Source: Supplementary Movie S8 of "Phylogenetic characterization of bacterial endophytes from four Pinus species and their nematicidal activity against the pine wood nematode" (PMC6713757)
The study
The authors isolate bacteria living inside needles, stems and roots of four pine species in Korea, make ethyl acetate extracts from their cultures, and test these in vitro on eggs, L3/L4 juveniles and adults of the pine wood nematode Bursaphelenchus xylophilus, which causes pine wilt disease.

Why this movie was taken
It belongs to the L3/L4 juvenile test, where water, solvent (3% DMSO in methanol), abamectin and two bacterial extracts are compared. This one is the abamectin treatment (a commercial nematicide, the positive control) at 1,000 ppm, listed as 24 h after treatment. About 100 nematodes were placed per test in 96-well plates; the average L3/L4 length is given as 208 µm. Single greyscale microscope view, no fluorescent marker or colour code; the paper names a digital cell imaging system for viewing the worms. Seven frames; the printed clock runs from 00:00 to 00:06 s, so apparently about 1 s per frame. Scale bar 100 µm.

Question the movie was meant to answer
What are the posture and movement of L3/L4 juveniles after abamectin treatment, and do individual worms move during the clip?

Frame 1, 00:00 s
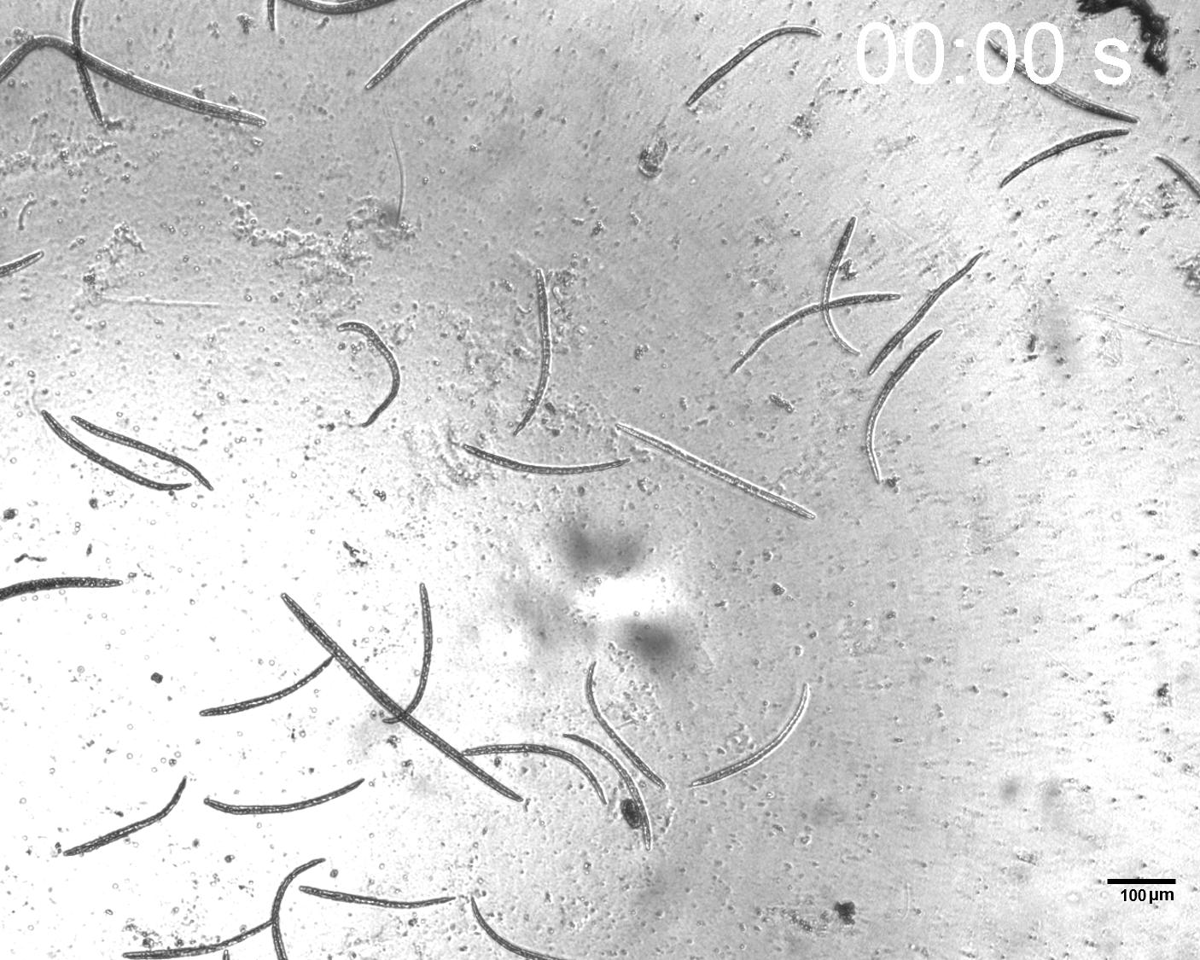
These are L3/L4 juveniles of the pine wood nematode, each a pressurised tube of cuticle with longitudinal muscle along its dorsal and ventral sides. In C. elegans, cholinergic motor neurons contract one side while GABA neurons relax the other [PMC3990606], and alternating bends pass along a swimmer as a wave. Abamectin targets this control: avermectins hold open glutamate-gated chloride channels, which hyperpolarises and silences the cells carrying them. The clip tests whether any drive to the muscles remains after 24 h.

At this moment the worms show little sign of a propagating wave. Most lie nearly straight or in one shallow arc, with a few more strongly hooked, and hardly any carry the alternating bends of a swimmer. In this species, living worms are described as S-shaped, wavy or coiled, and worms dying in abamectin as stiffening into J or C shapes [PMC12470252], so the arcs lean toward poisoned animals. Whether the muscles are slack or stiff cannot be read from a still pose. The bodies keep smooth outlines and granular contents, so the worms have not visibly disintegrated. Most measured worms are about 200 to 280 µm long, but two exceed 400 µm and are perhaps older animals.

Posture alone cannot prove paralysis, death or a resting pause; the following seconds can test for movement, though stillness would not distinguish paralysis from death.

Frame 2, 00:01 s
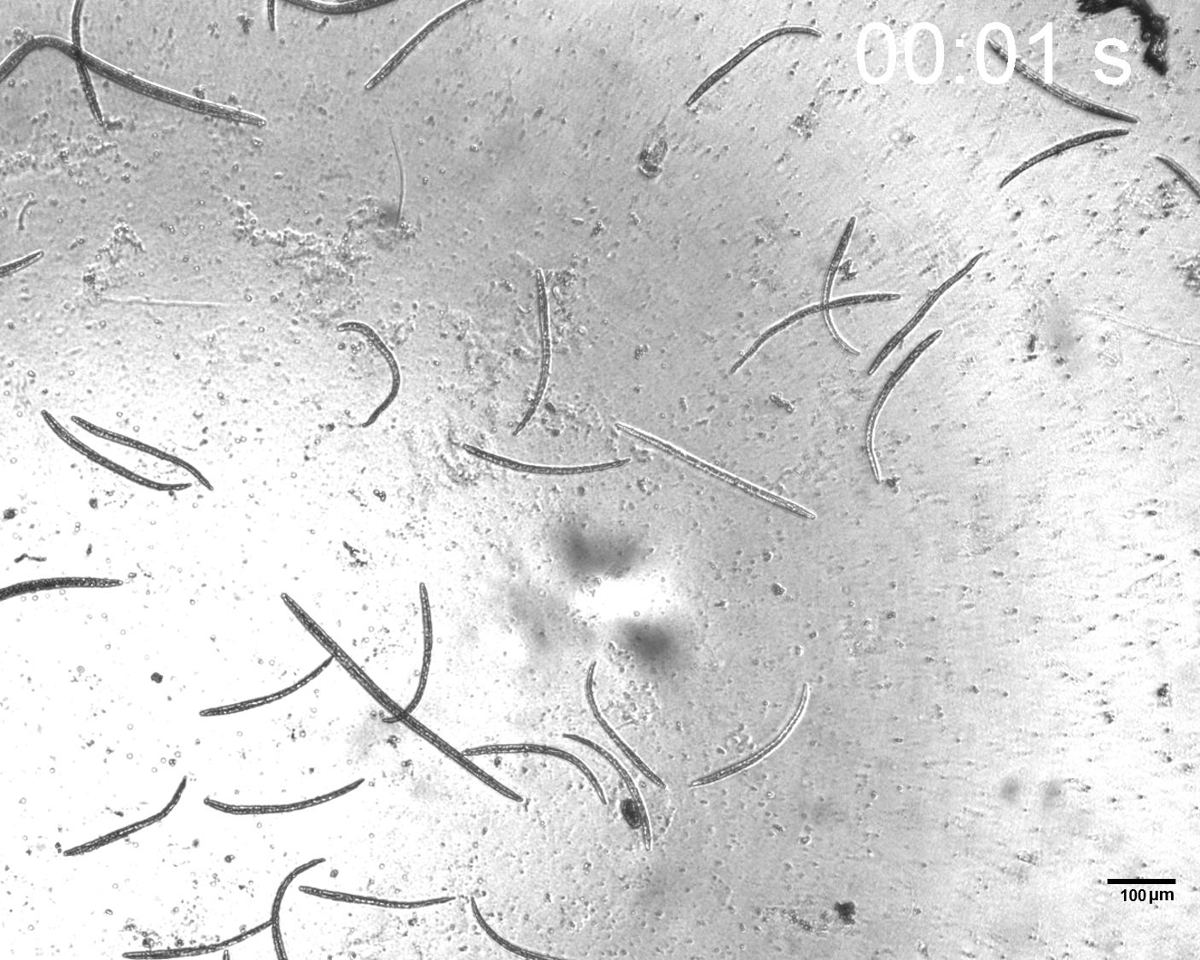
No juvenile visibly bends, shifts or changes curvature over this second, so the motor circuit is producing no body movement large enough to see here. Worms that cross or touch keep the same contact points, and both ends of each body stay in place, without even a small head sweep. In other nematodes, a swimming worm in liquid completes roughly a bend cycle or more per second. A single worm could by chance be caught twice at the same phase, but dozens could not, so active swimming is very unlikely.

The arced and hooked worms hold their curves as steadily as the straight ones hold theirs. This fits muscles that receive no changing drive, with the cuticle and internal pressure probably keeping the shape, although a fixed one-sided contraction would look the same. Channel-mediated silencing by abamectin is a plausible cause, but one second of stillness cannot exclude a brief pause or separate paralysis from death.

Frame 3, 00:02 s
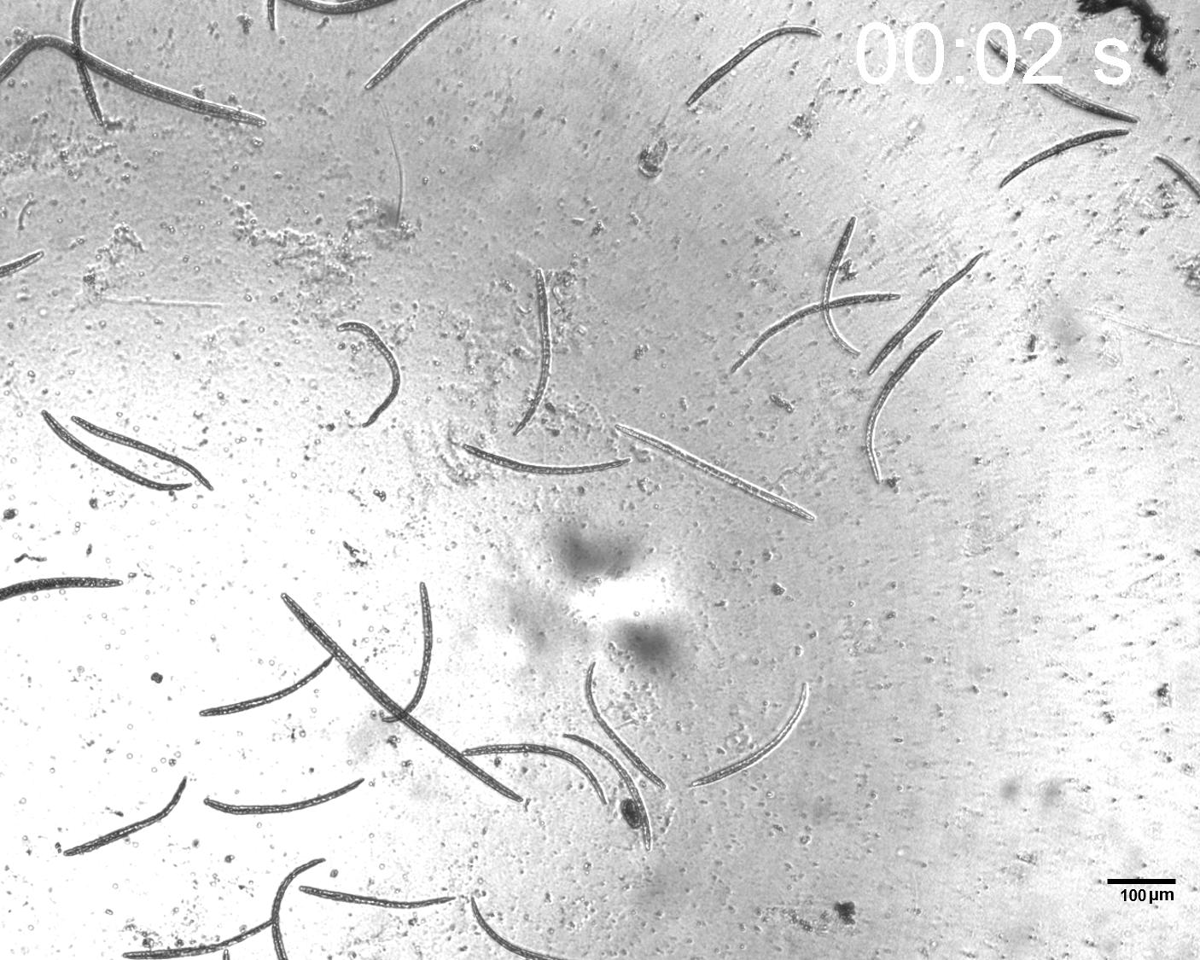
The juveniles show no swimming for a second consecutive interval: their body-wall muscles still produce no bend, head sweep or net travel. Near the centre of the field, the straight worm stays straight, its arced neighbours keep their curvature, and the crossed pairs still meet at the same points. Two or three worms near the centre do pivot by about a micrometre at one end, but they turn as rigid bodies, so this is probably a passive nudge rather than muscle work. Specks out of the worms' focal plane drift by tens of micrometres per second in places, so the fluid moves at another depth.

Most worms have probably settled on the well bottom, where they neither propel themselves nor get carried along by that fluid. Continued stillness across so many animals makes a shared resting pause less likely and fits the loss of motor drive expected from abamectin. A brief twitch that returned to the same posture between frames would be missed, and the pharynx is too small here to show whether pumping has stopped. Paralysis and death remain indistinguishable.

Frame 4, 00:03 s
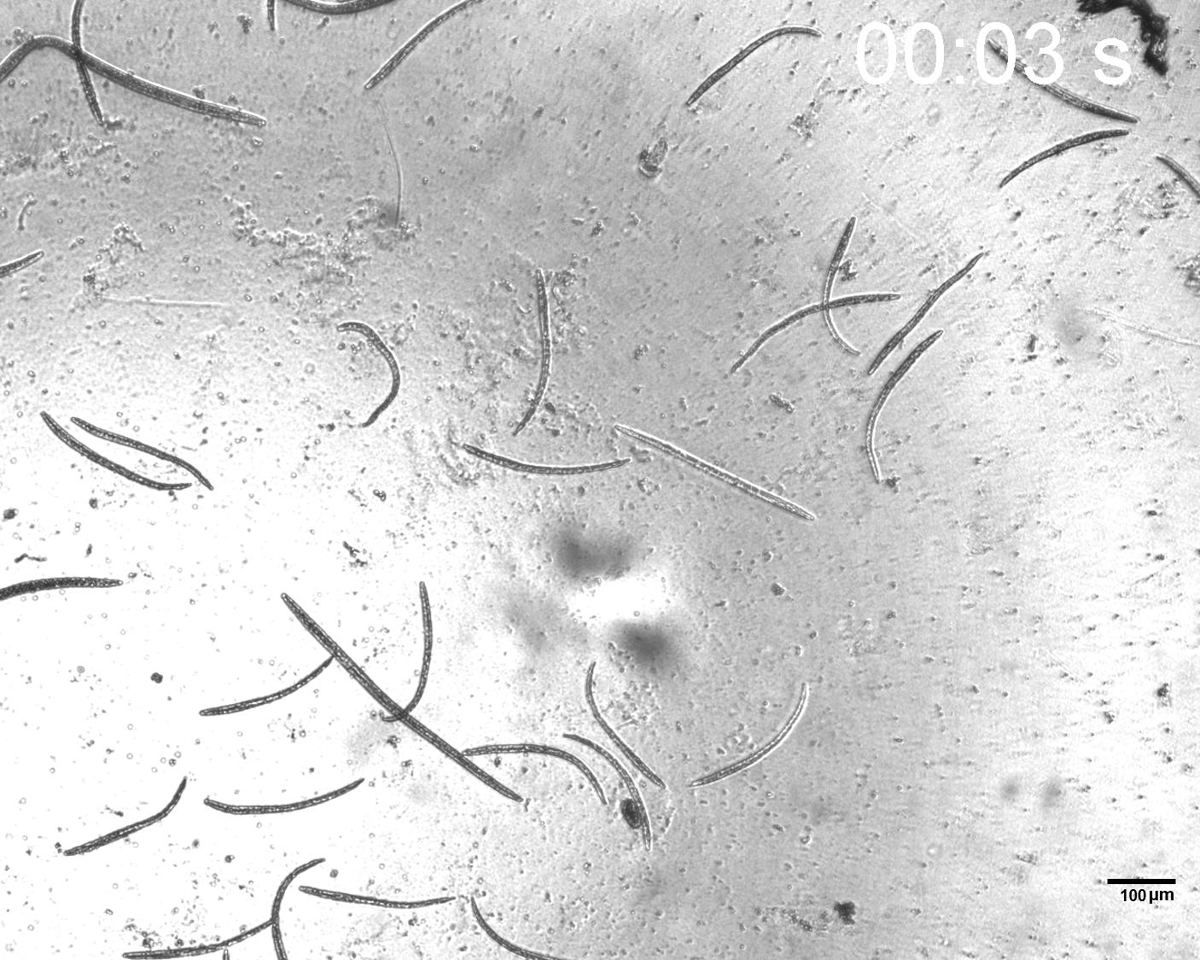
The juveniles still neither bend visibly nor travel in the third second. The arced worm beside the upper crossed pair makes a sensitive test: one end still rests against the same clump of debris and its curve is unchanged, while the nearly straight worm beside it keeps its place among the same particles. The one measurable change is in two worms lying side by side well away from them. Both turn about half a degree in the same sense, moving their ends by 1 to 1.5 µm. Because the two shift together and by so little, a shared push from the fluid or through contact is as likely as a twitch.

The tips matter because a weakened or partly paralysed nematode can often still move its head or tail after coordinated swimming fails. The absence of any clear tip sweep suggests that loss of motor output involves the whole body, as expected if abamectin holds inhibitory chloride channels open widely in the nervous system. Dead worms would look the same.

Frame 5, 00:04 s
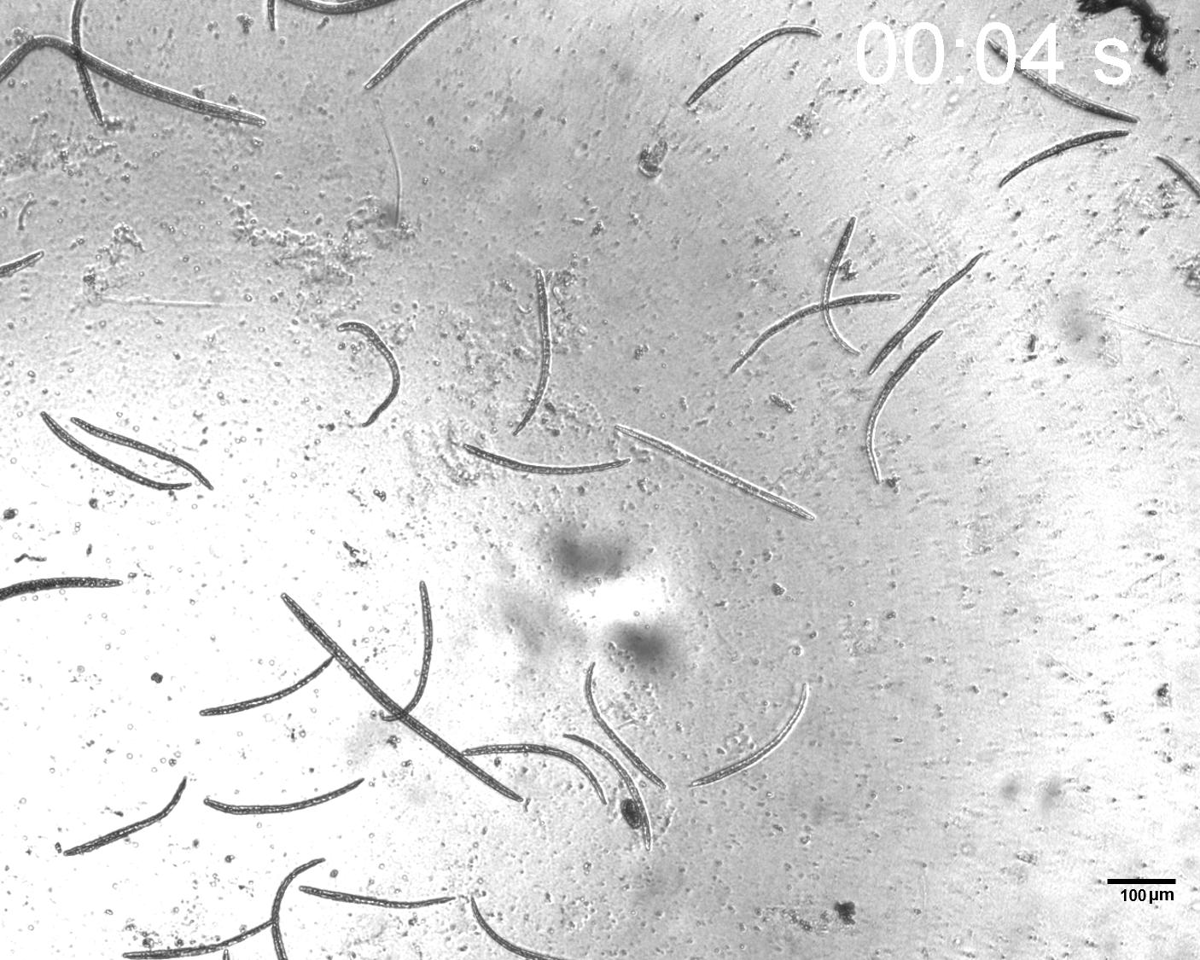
The juveniles still produce no visible movement, so four seconds have now passed without a clear bend, head sweep or change of posture. The long straight worm near the centre and the arced worms below it keep their shape, and shifts here stay within about a micrometre even where tips nearly touch. Out-of-focus specks keep drifting past at another depth, but the worms do not follow them, so there is no sign of residual motor output.

This strengthens the case for a sustained loss of movement across the group, probably through abamectin silencing motor control. The clip alone cannot assign the cause, because the methanol and DMSO solvent could also impair worms. The study's solvent-only clip of the same stage argues against that, since most of its worms coil and bend afresh from one second to the next. Neither clip shows whether the loss is reversible. Touching the worms, or washing them and watching for recovery, would help separate paralysis from death.

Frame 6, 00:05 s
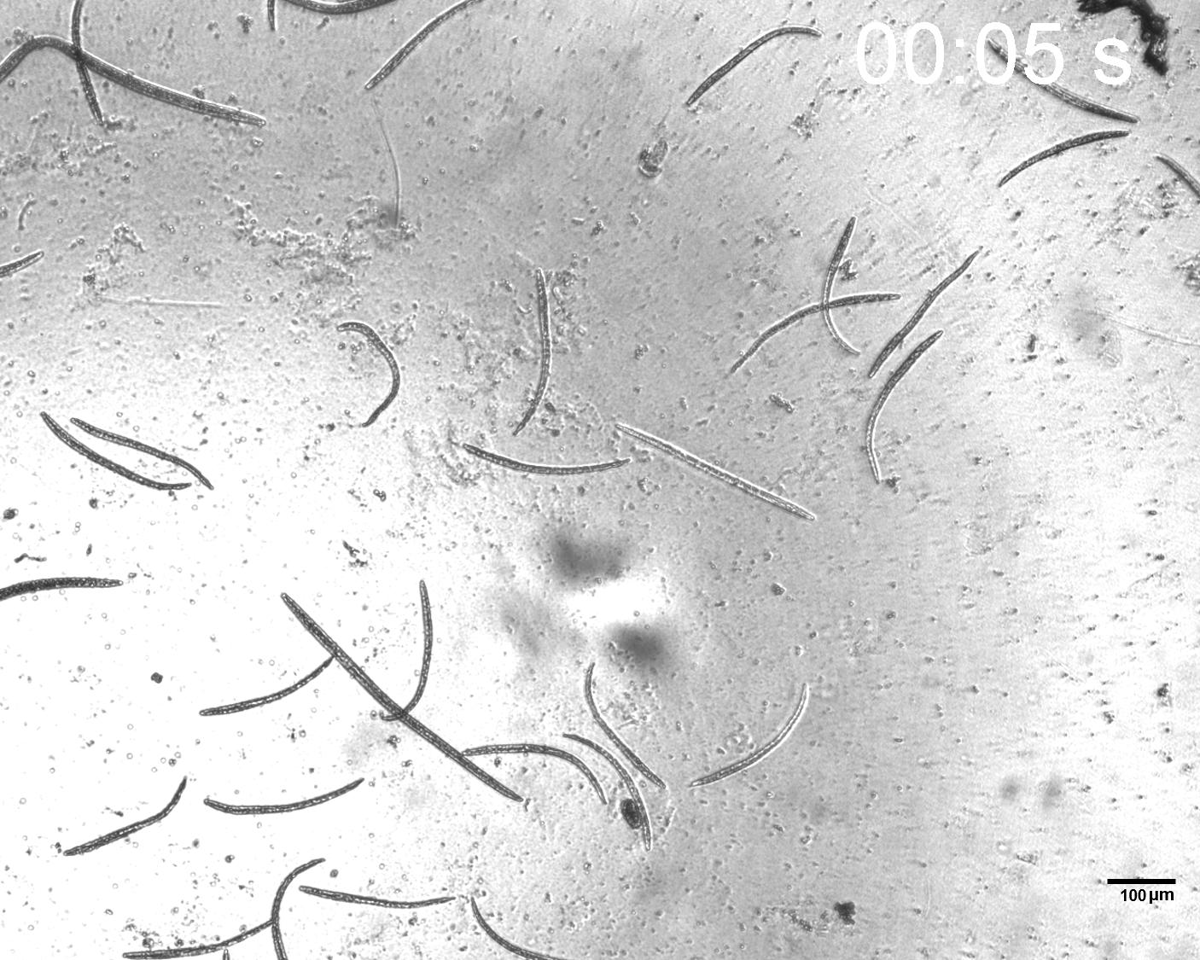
One juvenile now moves: the nearly straight worm between the upper crossed pair and the arced worm whose end rests against debris. Its far tip swings about 6 µm toward the crossed pair, while the opposite end shifts about 4 µm. The whole body turns by roughly 2° about a point in its nearer half and slides about 2 µm along its length.

The worm turns as a stiff rod: its outline before and after matches to within about 0.3 µm once the turn is removed. A muscle contraction that bent one half should have changed the curvature, so this looks more like passive pivoting than a bend. A brief contraction that relaxed between frames, leaving the worm displaced, cannot be excluded, and in that case the animal would be alive.

The neighbours and the particles on the same surface barely move, so the stage did not shift. Fluid is flowing at another depth, however, and could nudge a loosely held worm, although that flow is not in the direction of the swing. The displacement forms no propagating wave and the other juveniles remain still, so strong suppression of movement across the group still stands.

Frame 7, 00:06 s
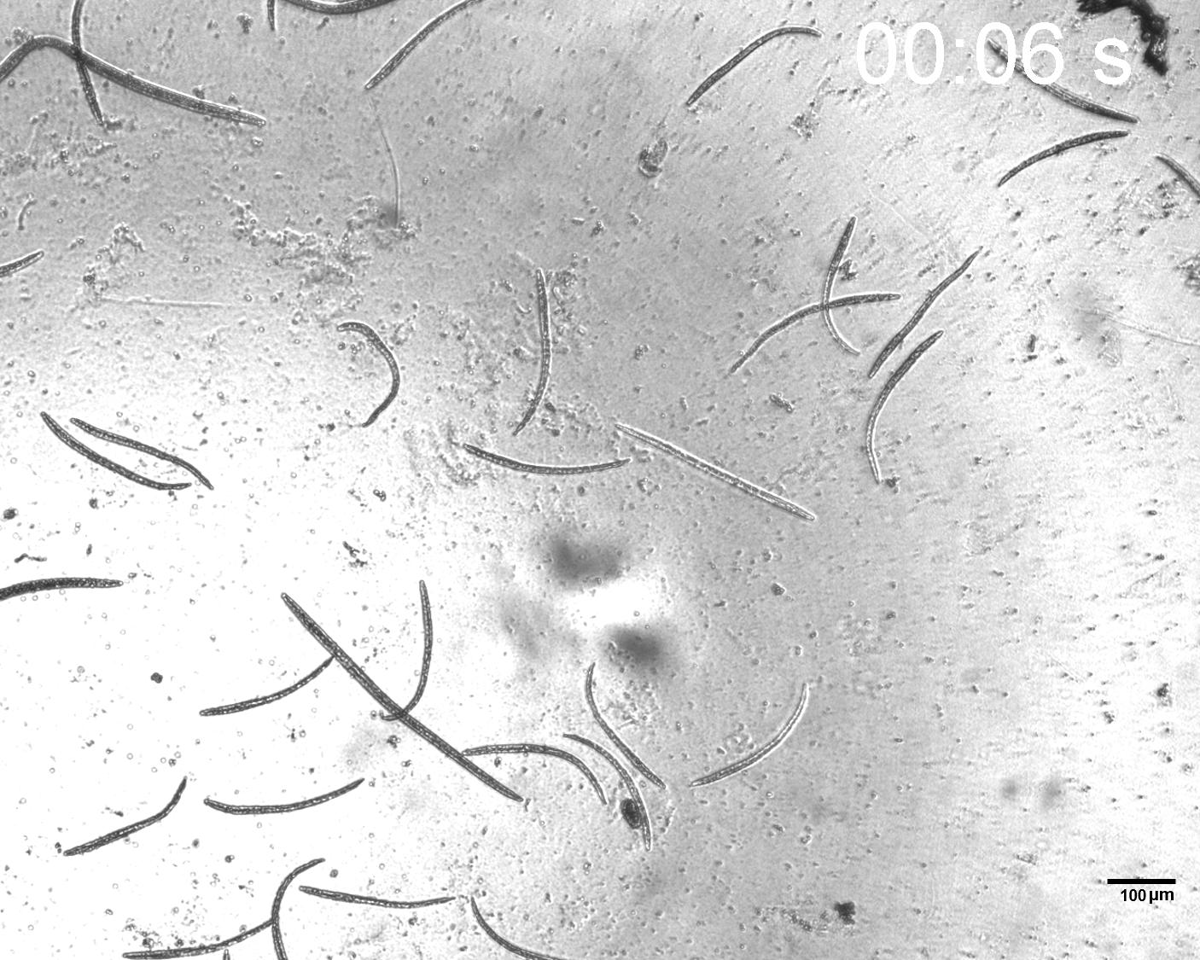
The juveniles are again almost completely still, and the worm that swung a second ago neither completes a bend nor returns. It keeps its new position beside the arced worm, with both ends within about half a micrometre of where they were. A working motor circuit would normally follow a bend with one to the opposite side. A single rigid turn that is then held, with no change of curvature, fits passive pivoting better than a muscle contraction, although it does not rule out a brief one.

The crossed pairs, the arced worms and the long straight worm keep their postures throughout. Over six seconds the group therefore shows no swimming and one displacement of a few micrometres that need not be muscular, which fits the profound loss of motor output expected from abamectin's opening of inhibitory chloride channels. Intact outlines do not prove survival, so the clip supports immobilisation but cannot establish how many worms are dead.

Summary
A nematode swims by contracting the longitudinal muscle on one side while relaxing the other, under alternating excitatory and inhibitory motor input. Avermectins such as abamectin are known to hold glutamate-gated chloride channels open, silencing neurons and leaving the muscles without drive. The juveniles here fit that loss of drive. At 00:00 most lie straight or in a single shallow arc, with smooth outlines and granular contents. From 00:00 to 00:04 none swims, bends clearly or travels, and crossed pairs keep the same contacts; the worms measured shift by at most about 1.5 µm from one second to the next. By 00:05 one nearly straight worm beside the upper crossed pair has turned about 2° as a stiff rod, its far tip moving about 6 µm and its other end about 4 µm. It holds that position at 00:06, with no return stroke or wave. The group is therefore immobilised throughout. Paralysis is the likely mechanism, but the clip shows neither channel activity nor muscle tone, and some or all of the worms could be dead.

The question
The movie answers posture clearly and movement partly. All frames show mostly straight or gently arced juveniles, a few strongly hooked, with hardly any alternating bends. None swims or travels at any time. One individual is displaced between 00:04 and 00:05, without a measurable change of curvature, so passive pivoting is more likely than a bend, though a contraction that relaxed between frames is possible. Frames about a second apart would miss brief twitches. The study's water and solvent clips at the same stage show most worms changing shape every second, so the stillness is unlikely to come from solvent or handling. The movie cannot separate paralysis from death; its caption likewise pools the two, at 80% dead and paralysed, and the clip shows no clear sign of the remaining active worms.

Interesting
First, the single turn could be a sign of life in a less affected worm, but confidence is low. The body did not bend, and out-of-focus specks drift past at roughly 10 to 50 µm per second, so fluid moves at another depth, although not in the direction of the turn. Two worms lying side by side elsewhere also shifted together by 1 to 1.5 µm between 00:02 and 00:03. Faster, longer recording, gentle touch and tracer beads would separate contraction from flow.

Second, many worms hold arcs while others are straight. In this species, worms dying in abamectin are reported to stiffen into J or C shapes, while living ones are S-shaped, wavy or coiled [PMC12470252]. The arcs could therefore mark dead worms, or simply where each stopped or uneven residual muscle tone. I am sure of the difference but not its cause. Recording from the moment of dosing, then comparing with heat-killed worms and worms washed free of drug, would test this.

Third, some worms look paler than others. Most measured worms are about 200 to 280 µm long, but two exceed 400 µm. Mixed stages are likely; the paleness could be depleted lipid or simply focus and lighting. Staging each worm, lipid staining and a viability dye could show whether stage or reserves affect sensitivity.

